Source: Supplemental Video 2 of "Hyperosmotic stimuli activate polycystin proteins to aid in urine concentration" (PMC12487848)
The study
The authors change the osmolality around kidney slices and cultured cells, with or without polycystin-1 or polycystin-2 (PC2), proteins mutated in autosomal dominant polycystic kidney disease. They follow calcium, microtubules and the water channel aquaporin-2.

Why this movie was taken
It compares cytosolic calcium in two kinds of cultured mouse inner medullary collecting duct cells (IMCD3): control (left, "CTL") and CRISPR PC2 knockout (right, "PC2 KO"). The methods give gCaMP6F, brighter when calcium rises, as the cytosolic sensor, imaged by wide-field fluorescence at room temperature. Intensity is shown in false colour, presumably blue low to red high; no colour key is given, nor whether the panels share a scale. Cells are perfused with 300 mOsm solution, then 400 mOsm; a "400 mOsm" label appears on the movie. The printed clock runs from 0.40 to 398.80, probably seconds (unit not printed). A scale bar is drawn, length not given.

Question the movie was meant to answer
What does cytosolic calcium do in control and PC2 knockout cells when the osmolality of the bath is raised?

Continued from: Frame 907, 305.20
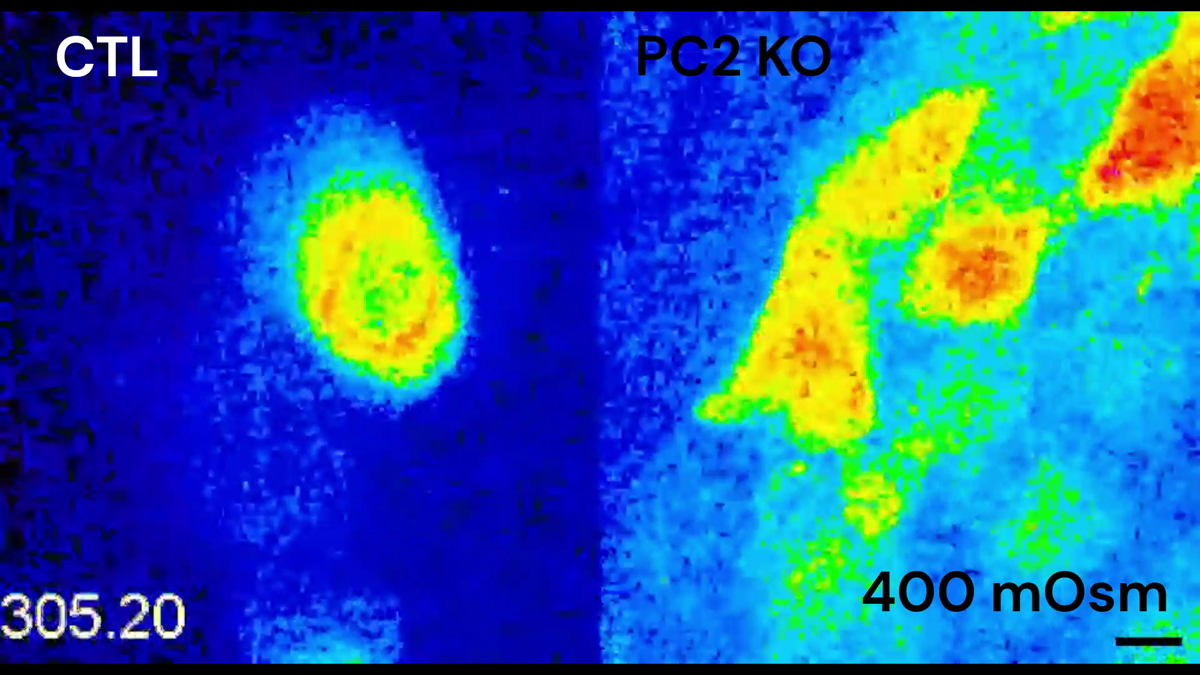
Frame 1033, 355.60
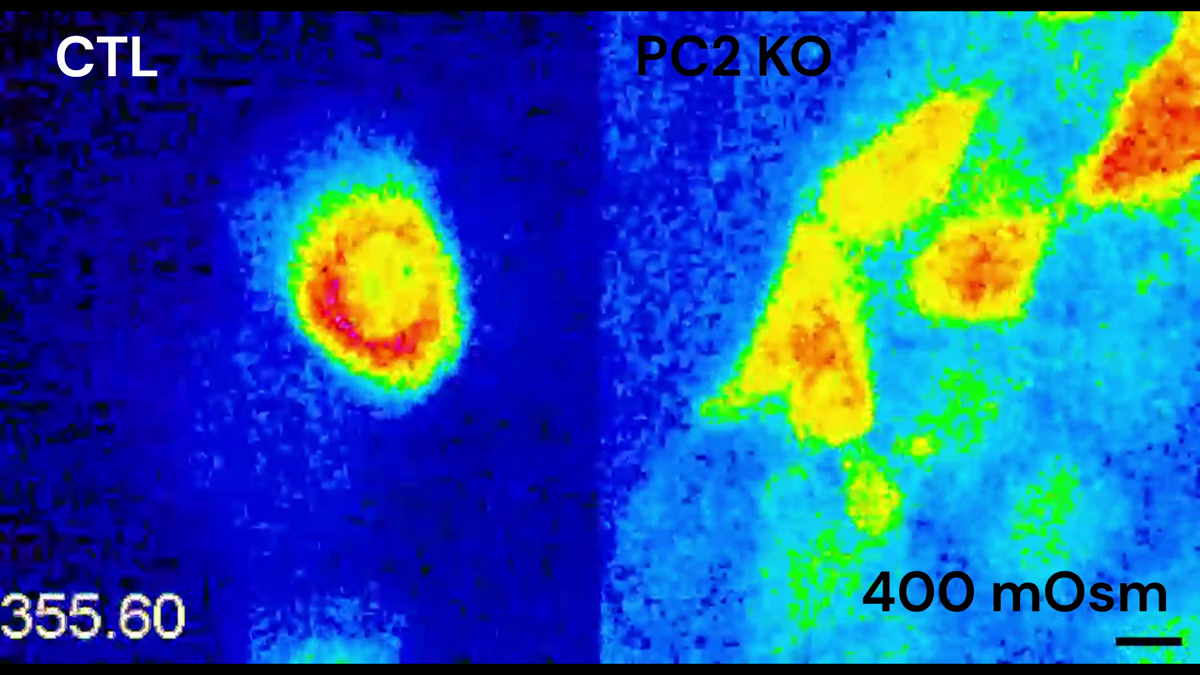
The bright control cell fires a third calcium surge before fully clearing the second. Its gCaMP6F signal dips to about clock 319, then rises in a small perinuclear patch by 322, spreads along that side of the ring by 330, peaks between about 339 and 347 and is easing by 355.60. The probable nucleus brightens together with this crescent, while the far side of the ring follows about six seconds later and stays lower.

The surge again starts locally and spreads, supporting ER release that recruits more release. The order, from crescent and nucleus to the far side, suggests calcium moving across the cell, though out-of-focus light from the crescent may add to the nuclear signal. This time the crescent stays highest instead of evening out, perhaps because ER or channels are concentrated there, or local entry feeds it. With roughly 45 seconds between the last two peaks, the 100-second rhythm I suggested at 305.20 was premature; release recurs irregularly, probably before clearance is complete.

The faint control neighbours show no matching surge, so this cell probably drives itself. The knockout cells stay nearly steady; the pointed cell's better-defined lower body could be slight shrinkage or focus. The contrast continues to fit PC2-dependent signalling, in few cells.

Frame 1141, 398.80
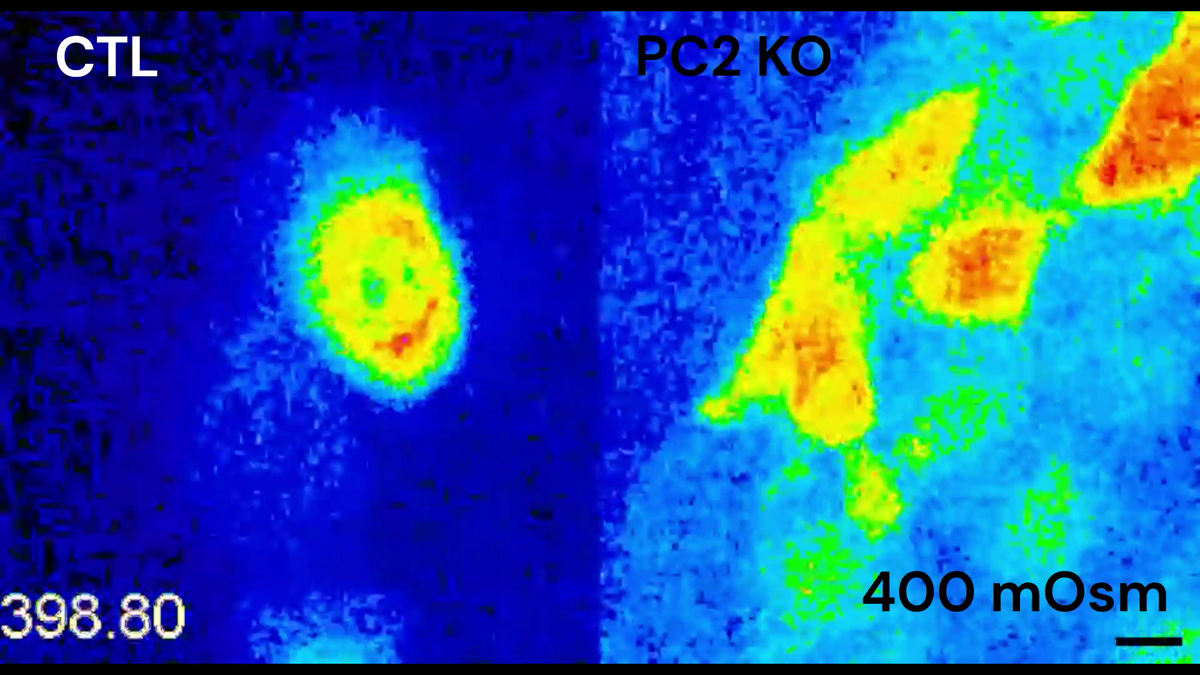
The bright control cell keeps most of its third calcium surge to the end of the recording; clearance has begun but is far from complete. Its gCaMP6F signal stays high along the crescent, with a slight rebound near clock 370. It evens out around the ring by 384, picks up briefly on the opposite side near 391, and drops across the cell by 398.80, leaving one small high patch. Even then it remains well above both its starting level and the low it reached at 280. Pumps and exchangers are probably only just outpacing a source that keeps firing in local bursts. Because the peak shifts around the ring, my idea at 355.60 of ER or channels concentrated in the crescent cannot be the whole explanation. Stable background argues against light loss for the final drop.

A second control cell adds a brief local event: a small spot beside the faint cell at the lower edge of the field flashes between about 386 and 391. Local calcium release or entry is a likely cause, though a passing bright particle is possible.

The knockout cells hold steady, so none has shown a comparable surge about 350 seconds into 400 mOsm. Repeated, delayed control surges fit PC2-dependent signalling, but with few cells, a short baseline and no return to 300 mOsm, spontaneous activity or cell-to-cell differences are not excluded.

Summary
Collecting duct cells keep cytosolic calcium low by balancing entry and ER release against pumps and exchangers. A 300 to 400 mOsm step should draw water out and stress membrane and cytoskeleton, and PC2, a cation channel, could help turn that stress into a calcium signal. The 400 mOsm label appeared at about clock 47. The bright control cell showed a small fluctuation before it, then fell below baseline and stayed there until about 132. Its gCaMP6F signal then ramped up, paused near 176, surged to display saturation at 190–196, fell by 204 and was slightly below its starting level at 254.80. A second surge began near 288, and a third began near 320 on top of it and peaked near 343. Both started in a perinuclear patch. The cell was still well above its starting level at 398.80. Fainter neighbours showed smaller rises, most clearly at 150–200 and 209–254. The knockout cells showed no surge; their level changed mainly in abrupt steps shared by all cells, which focus or light would cause. Lasting shrinkage was not evident in either type.

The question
After the switch to 400 mOsm, calcium in the control cell rose late and repeatedly, while calcium in the PC2 knockout cells showed no comparable rise. The contrast is visible by comparing 0.40 and 70.00 with 176.40, and in the surges at 190.80–195.60, 296.40 and 338.80. The paper's tubule movie shows a similar genotype contrast, but there the wild-type signal begins to rise within about ten seconds of the label (if its clock is in seconds) and climbs smoothly. The delay of about 85 seconds here includes an unknown time for solution to arrive. The movie answers partly. It shows the difference in these cells, but one control cell supplies most of the response. The baseline is short, 300 mOsm is not restored, and no PC2 rescue is shown. The brighter knockout cells could also have less room to brighten if the sensor is near saturation, and absolute calcium levels cannot be compared between panels.

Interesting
1. The second and third control surges begin locally, spread around the nucleus and recur irregularly. This suggests ER release that recruits more release, perhaps prolonged by PC2, whose role in the ER is debated (PMC9399649). The pattern is clear in one cell, the source uncertain. Calcium-free medium, store depletion and blockers of IP3 and ryanodine receptors would separate release from entry.

2. The fainter control neighbours have their own timing. The adjoining cell peaks with the bright cell near 190 but fires again from a small spot at 236. The lower neighbour shows a local event at 209–228, then a broader rise starting at the end facing the bright cell as that cell dims. In rat inner medullary duct, vasopressin-driven calcium oscillations also differ in frequency from cell to cell (PMC10497751). I am confident of the timing, unsure of any link. Gap junction blockers, apyrase and isolated cells would test it.

3. The knockout cells look dimmer at 254.80 and 398.80 than at 0.40, but most of that loss in the bright cells comes in two brief steps, near 221 and 252–254, simultaneous in every cell. A falling resting calcium would not do that, so focus or light is the likely cause, and slow calcium changes in these cells cannot be judged. A ratiometric sensor, focus lock, 300 mOsm time controls and an ionophore check of sensor range would tell.

